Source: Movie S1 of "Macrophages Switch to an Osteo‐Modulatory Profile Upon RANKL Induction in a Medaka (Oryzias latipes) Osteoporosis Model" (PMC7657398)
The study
The authors use transgenic medaka fish in which a heat-shock can switch on RANKL, a signal that induces bone-resorbing osteoclasts. They film macrophages in living, anaesthetised embryos to study how these cells behave around bone.

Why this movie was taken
It is the control without RANKL. A 9 days post fertilization mpeg1:mCherry-F/ctsk:GFP embryo, lacking the RANKL transgene, was kept at 39°C for 2 h and imaged by confocal microscopy from 2 h after heat-shock. mpeg1:mCherry-F labels macrophages; ctsk:GFP labels osteoclasts, but no green is seen in the first and last frames. Single panel: solid red objects on grey appear to be computer-rendered macrophages, and thin coloured lines are their tracks, already drawn in the first frame (the line colour code is not stated). Labels: VC, vertebral column; AGM, aorta-gonad-mesonephros. Clock h:mm:ss, 0:00:00 to 12:21:40; 108 frames, so about 7 min apart if evenly spaced. Scale bar 50 µm.

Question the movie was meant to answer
Where are macrophages located, and how do they move, in an embryo without RANKL induction?

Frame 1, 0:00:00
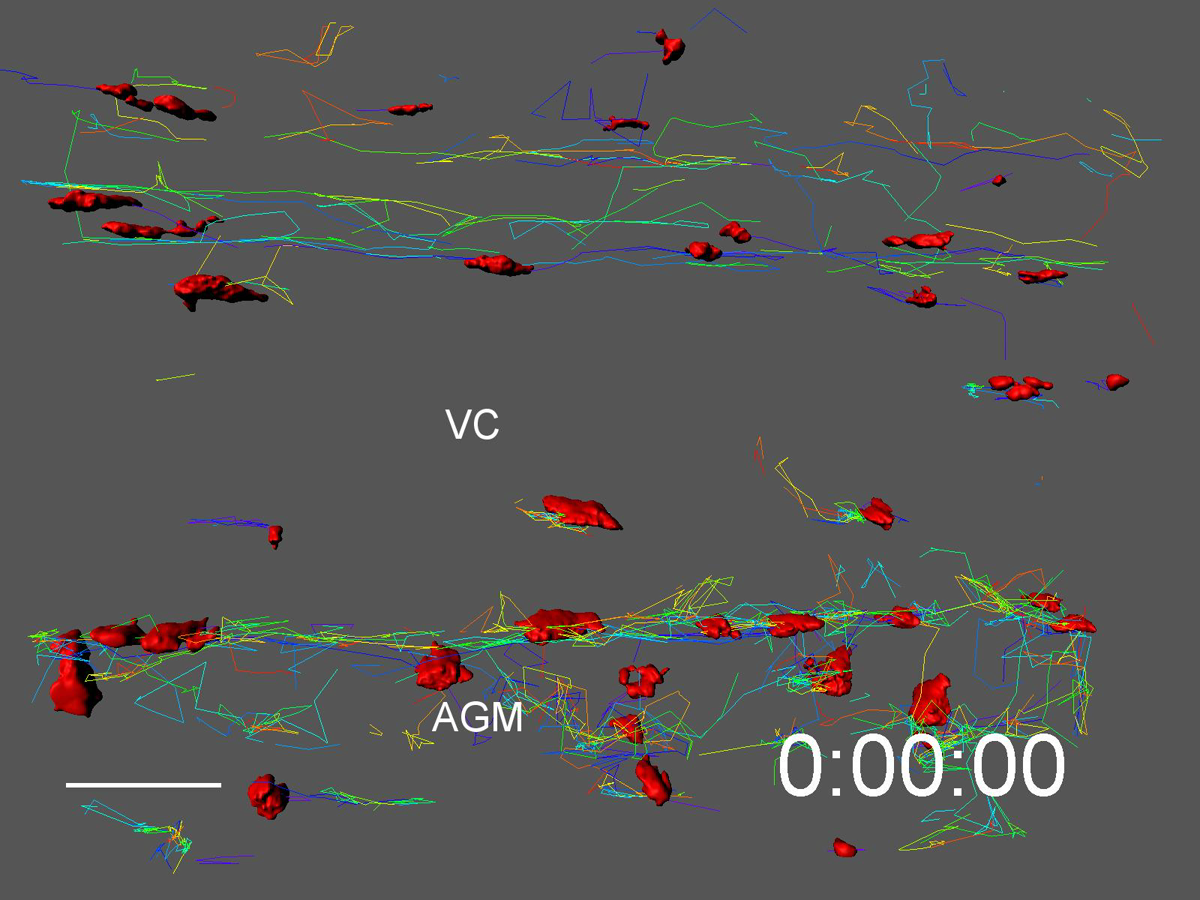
Macrophages are patrolling the trunk of an embryo that has had heat but no added RANKL, and most of them lie outside the vertebral column. These phagocytes, marked by mpeg1:mCherry, normally crawl through tissue sampling for debris and damage, and in vertebrates the myeloid lineage also supplies osteoclast precursors. RANKL, often made by osteoblast-lineage cells, binds RANK on such precursors and drives them to switch on resorption genes such as ctsk. Because this embryo lacks the transgene, it tests where macrophages go by default and whether heat alone draws them to bone.

No ctsk:GFP is seen, but the cells are shown as rendered mCherry surfaces, so this view is a weak test for osteoclasts; in uninduced medaka two days older, the trunk has none (PMC4770141). Nearly forty macrophage bodies form two main populations. Dorsal to the column, many are slender and stretched along the body axis; ventrally, bulkier cells line a strip between the column and the AGM, a blood-forming region, and others sit within it. A few lie along the column's margins, and a small group is already level with its mid-height at one end of the field, though at unknown depth.

The tracks summarise the whole recording: long axial paths dorsally, tangled local ones around the AGM, and few, short ones across the column. Vessels or tissue boundaries probably guide the axial routes, but neither is labelled.

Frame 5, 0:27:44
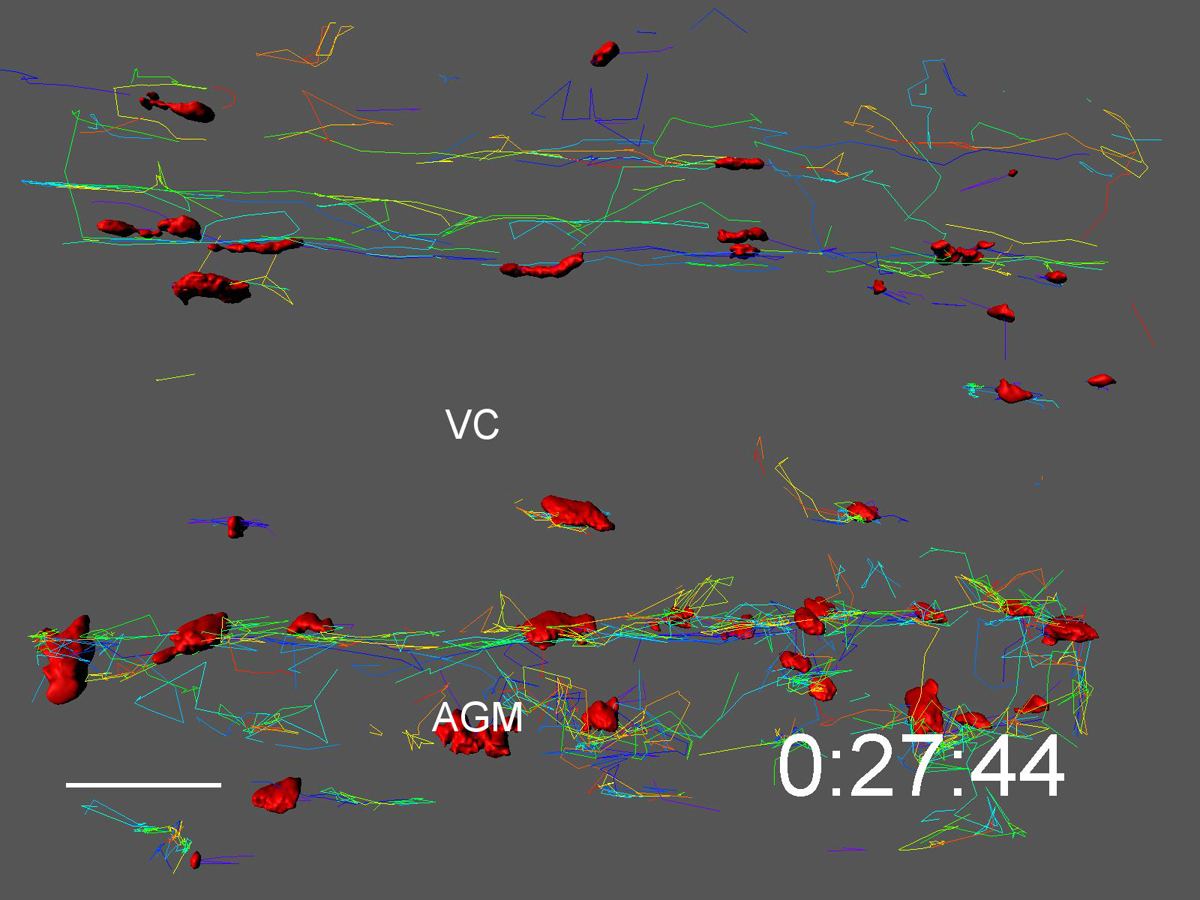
Over these 28 minutes the macrophages keep patrolling, and no more of them gather on the vertebral column, so heat alone has not visibly recruited them so far. The small group already level with mid-column stays there, coming together and apart. At the column's ventral margin, one bulky macrophage stays almost fixed and another wavers around one spot, while a small one shuttles roughly 25 µm along the axis and partly back. Such reversal suggests local sampling rather than steady pursuit of an attractant.

Around the AGM, movement is freer. One macrophage just beneath the ventral strip holds its position, then appears to drop about 19 µm deeper into the AGM within the last 7 minutes, near 3 µm/min. Nearby, a curved mass breaks into rounded bodies, one reaching the strip, so strip and AGM probably exchange cells. Because rendered surfaces fuse when cells touch, this does not show division. Dorsally, macrophages remain slender, and one stretches and bends along its axial path, consistent with crawling by protrusion and rear retraction in a confined space.

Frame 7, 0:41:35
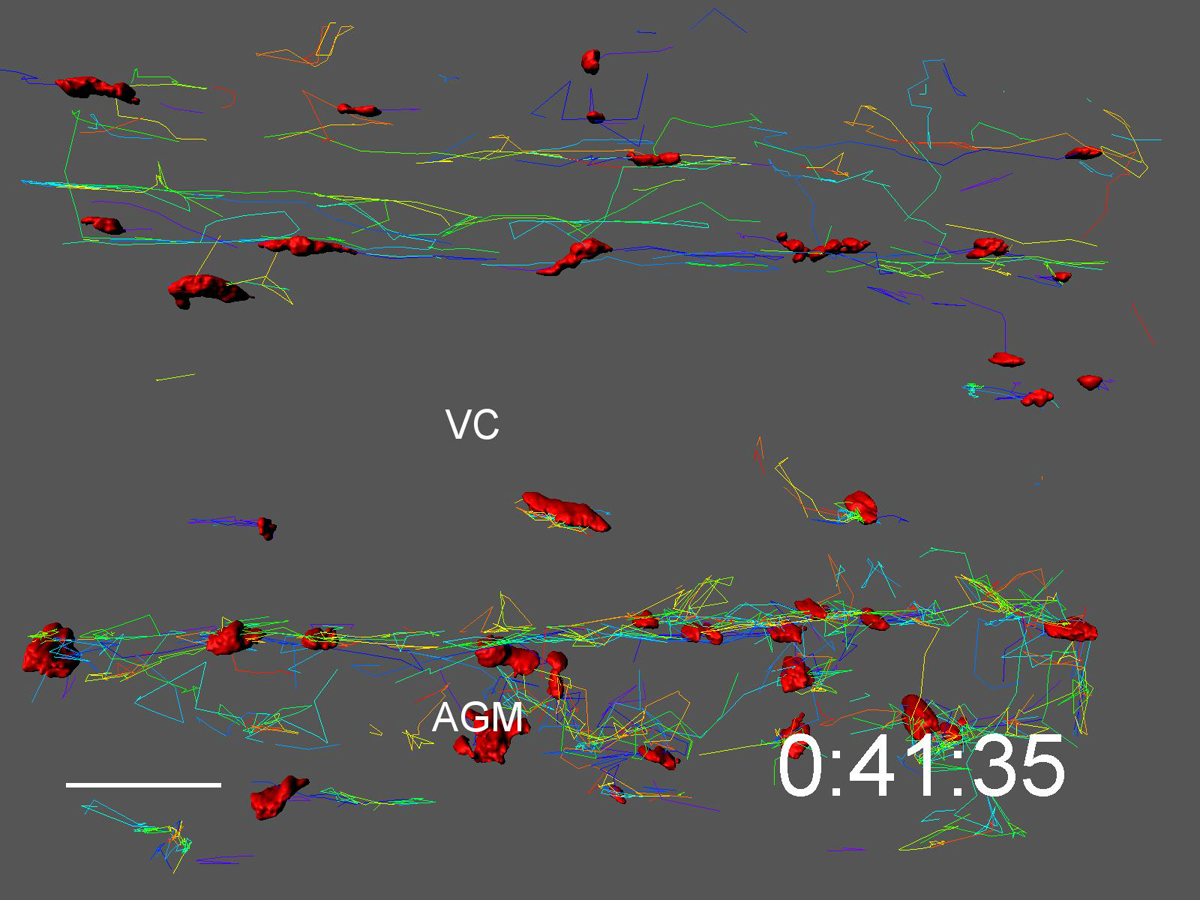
Dorsal macrophages are crawling both ways along the body axis, which argues against a single axial attractant. One stretches from about 28 to 44 µm, then shortens as its body moves about 27 µm overall, as expected if leading protrusions anchor before actomyosin pulls the rear forward. Another first creeps, then advances about 22 µm in 7 minutes (3 µm/min). On a neighbouring route, a macrophage appears to run the opposite way at about 4 µm/min, then slows as another catches up.

One dorsal macrophage turns ventrally and moves roughly 12 µm in the last 7 minutes, crossing the column's dorsal edge in projection toward the two already level with its mid-height. Movement over the column therefore does not require induced RANKL, although depth, and so contact with bone, cannot be judged. At the ventral margin, the bulky macrophages hold their places while the small one briefly branches and resumes axial movement.

Below, the large mass at the ventral strip resolves into rounded bodies nearer the AGM, again consistent with exchange, though their identities are uncertain.

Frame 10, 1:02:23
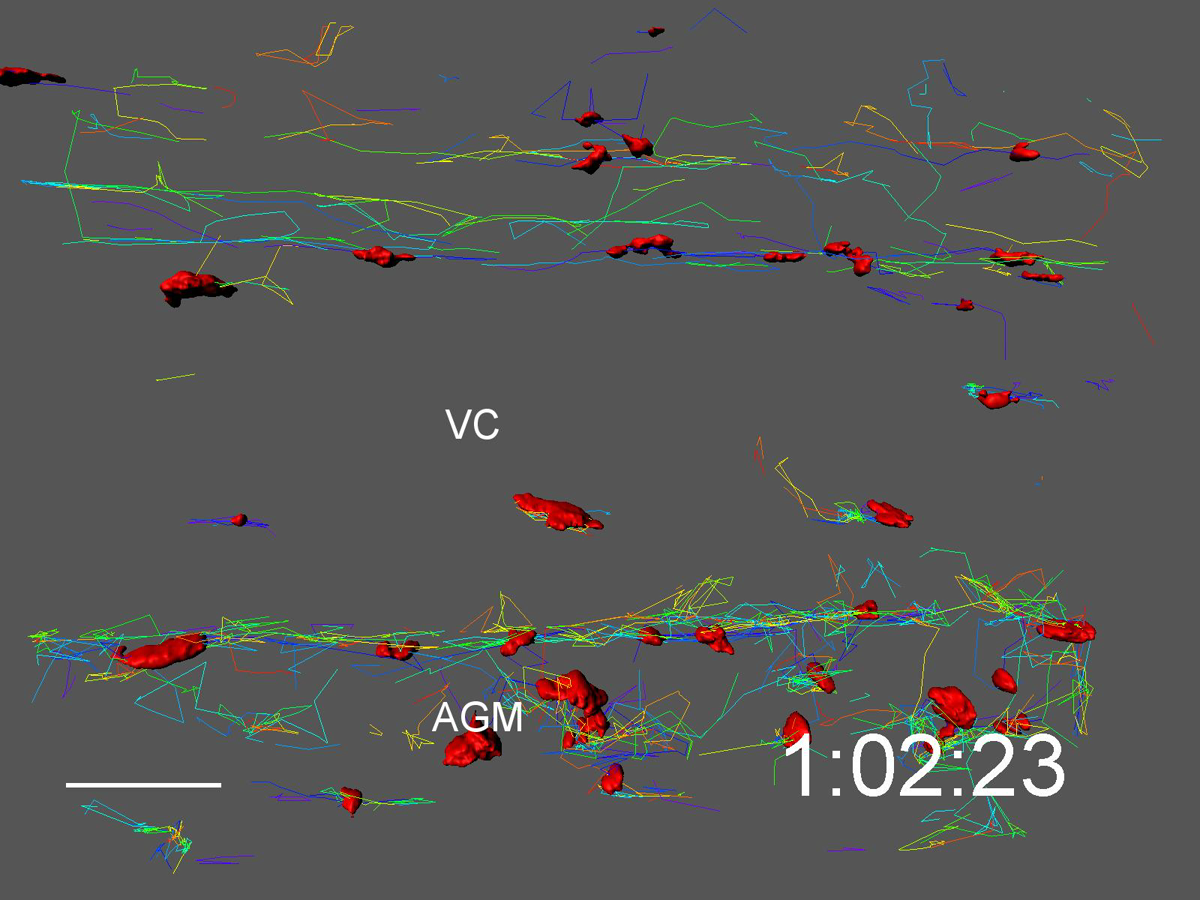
Macrophages keep travelling along tissue routes rather than converging on the vertebral column. Dorsally, traffic now runs in opposing lanes: on the route nearer the column, one macrophage pauses, stretches, then covers about 25 µm in 14 minutes (nearly 2 µm/min), while on more dorsal routes others move 20 µm or so the other way. Two bodies aligned on the nearer route finally separate in opposite directions, so contact between them was transient.

At the ventral margin, the macrophage that had wavered in place contracts, then elongates and shifts roughly 10 µm along the axis, showing that residence can give way to migration; its bulky neighbour stays put. Level with mid-column, the newcomer from the dorsal side meets a macrophage already there: the two render as one body about as large as both together, while a third drops out of view. Three bodies thus fall to one without evidence of accumulation. Meanwhile another small macrophage nears the dorsal margin.

Below, macrophages merge into a rendered mass at the strip that shifts into the AGM, probably a passing cluster rather than true cell fusion.

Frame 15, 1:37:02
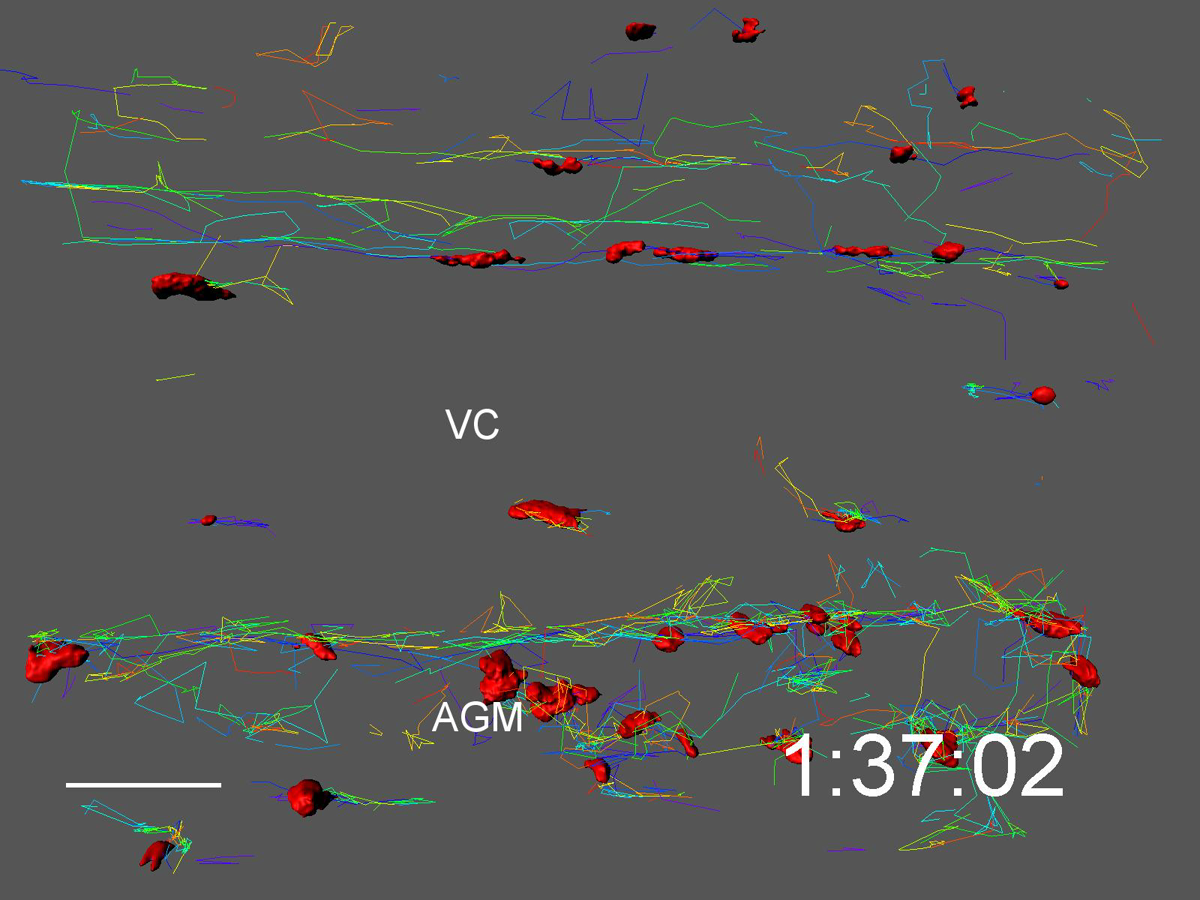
Macrophages keep patrolling, and those around the vertebral column shuttle along it rather than accumulate. At the ventral margin, the macrophage that had begun to migrate stretches farther along the axis, then a body reoccupies its old site. It probably returned, although a replacement is possible. The small neighbour again reverses, while the bulky one stays. The macrophage level with mid-column slides about 15 µm along the axis. The small dorsal macrophage I described as nearing the column instead heads away axially and is lost beside the dorsal route. None of this suggests a sustained attractant from bone.

Dorsally, one macrophage lengthens and advances about 27 µm in 14 minutes before stalling, while another on a higher route crawls steadily the other way (about 1 µm/min). Two more meet and separate, so contact there remains brief.

A bulky macrophage glides about 35 µm along the ventral strip. Deeper AGM bodies appear to rise to the strip, suggesting two-way exchange, though clustering obscures identities. Since the start, rendered area has fallen by about 30% with little change in number, so fading reporter or focus may explain some losses of small cells.

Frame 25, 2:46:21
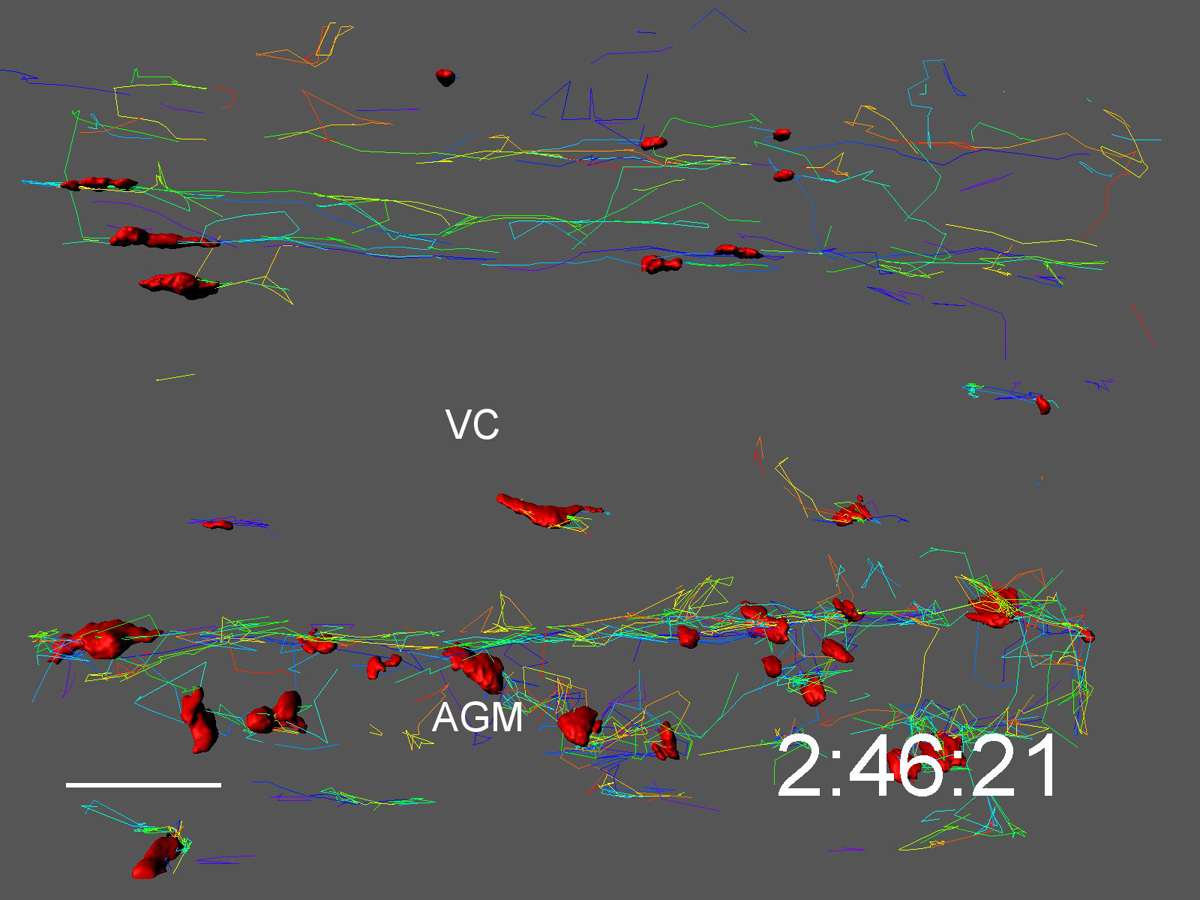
Macrophages are moving between tissue routes, so the dorsal paths guide them without confining them. One leaves the route nearer the vertebral column for a more dorsal one and covers about 110 µm in 50 minutes (just over 2 µm/min, fastest late), while its neighbour stays on the lower route and appears to back up at the end. Guidance cues or vessels probably set these paths, with crossovers between them.

At the column's ventral margin, the bulky macrophage tapers to about 35 µm without leaving; the next one extends along the axis, then retracts. This suggests probing from a held position. The small macrophage level with mid-column travels about 23 µm along the axis, is lost from view for about 14 minutes, and one reappears at its old place. It may have returned through another depth, or been replaced. A tiny mpeg1-positive body appears between it and the ventral margin for about 20 minutes, possibly a fragment.

Below, a deep macrophage apparently climbs roughly 30 µm into the AGM, while others cluster at the strip, supporting continued exchange.

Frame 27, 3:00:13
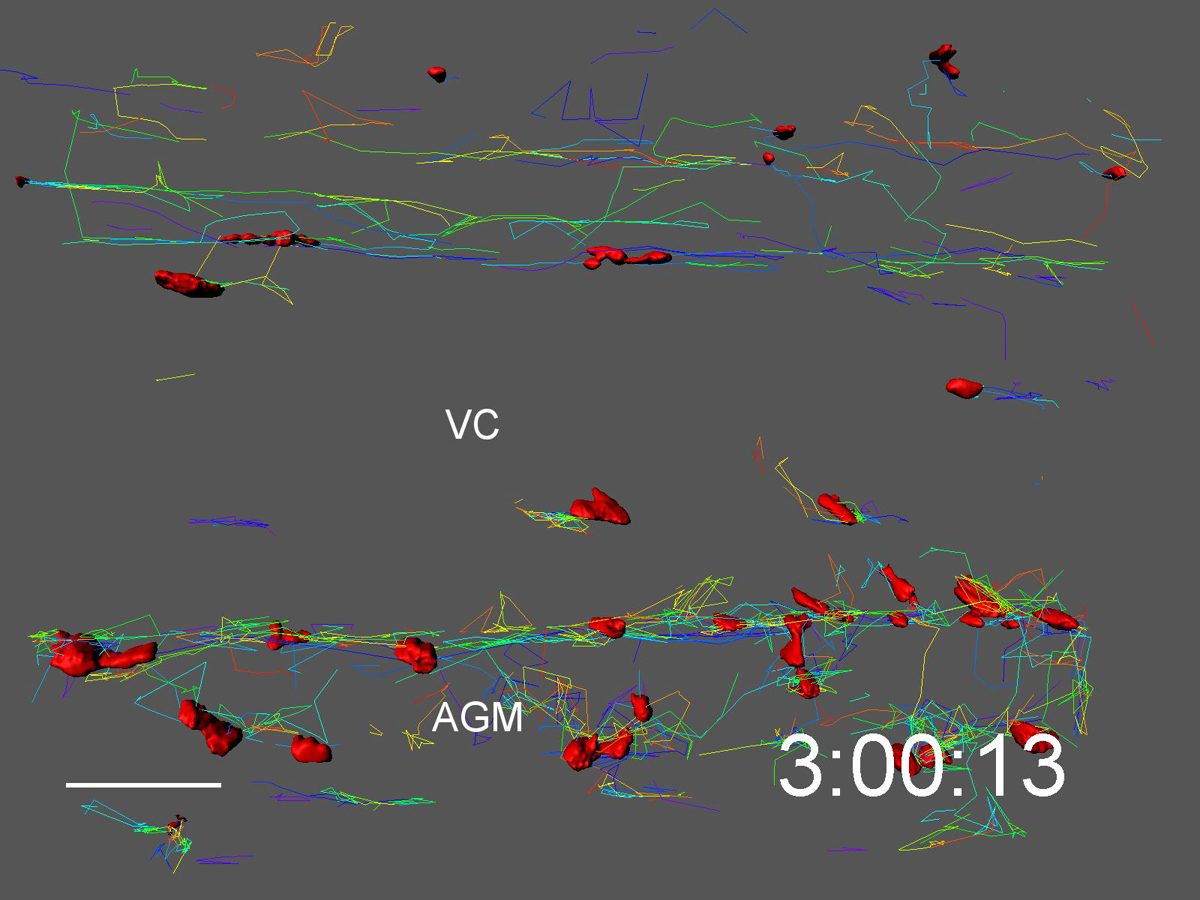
Macrophages along the vertebral column's ventral edge are now relocating as well as probing, but not accumulating. The bulky macrophage I described as holding its place draws in its long rear and shifts about 15 µm along the axis, so its earlier stretch was probably the first step of a slow crawl. The neighbour largely stays put, and the small shuttling macrophage disappears, perhaps leaving the volume. The macrophage level with the column travels back about 25 µm, again favouring patrol over arrest.

Dorsally, one macrophage advances about 34 µm (fastest in the first 7 minutes) while the one that switched routes crawls the opposite way and almost leaves the field; two others meet. New bodies appear farther dorsally, so changing numbers need not mean division or death.

At the ventral strip, one macrophage extends toward the column, while an AGM body seems to stretch up to the strip, though contact could mimic this. Exchange remains local, with no convergence on bone.

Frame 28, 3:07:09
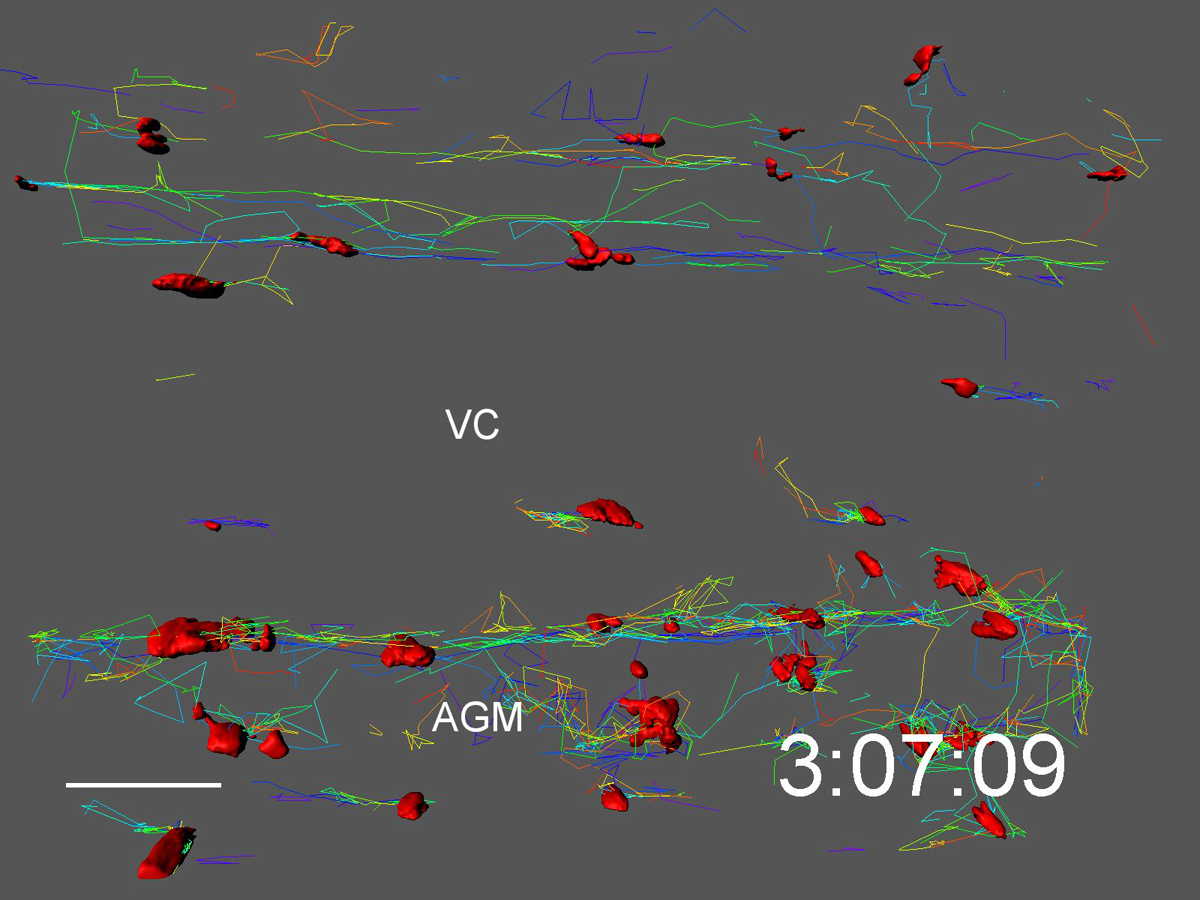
Macrophages next to the ventral strip are now moving toward the vertebral column, but they stop short of it, so this looks like local roaming rather than homing to bone. The one that had reached out from the strip detaches and moves about 12 µm columnward (nearly 2 µm/min); another nearby shifts a similar distance behind a ragged front. At the column's ventral margin, the neighbour that had stayed put slides about 11 µm along the axis, while the bulky macrophage remains.

Dorsally, two macrophages approach each other on one route. One shortens as its body advances about 17 µm; the other branches dorsally, probably probing a crossover.

The AGM body that seemed to stretch up to the strip is now separate from it, so contact or retraction is likelier than completed migration. Several bodies appear or enlarge together below the AGM and dorsally; a change in the depth or volume rendered could explain this as readily as immigration.

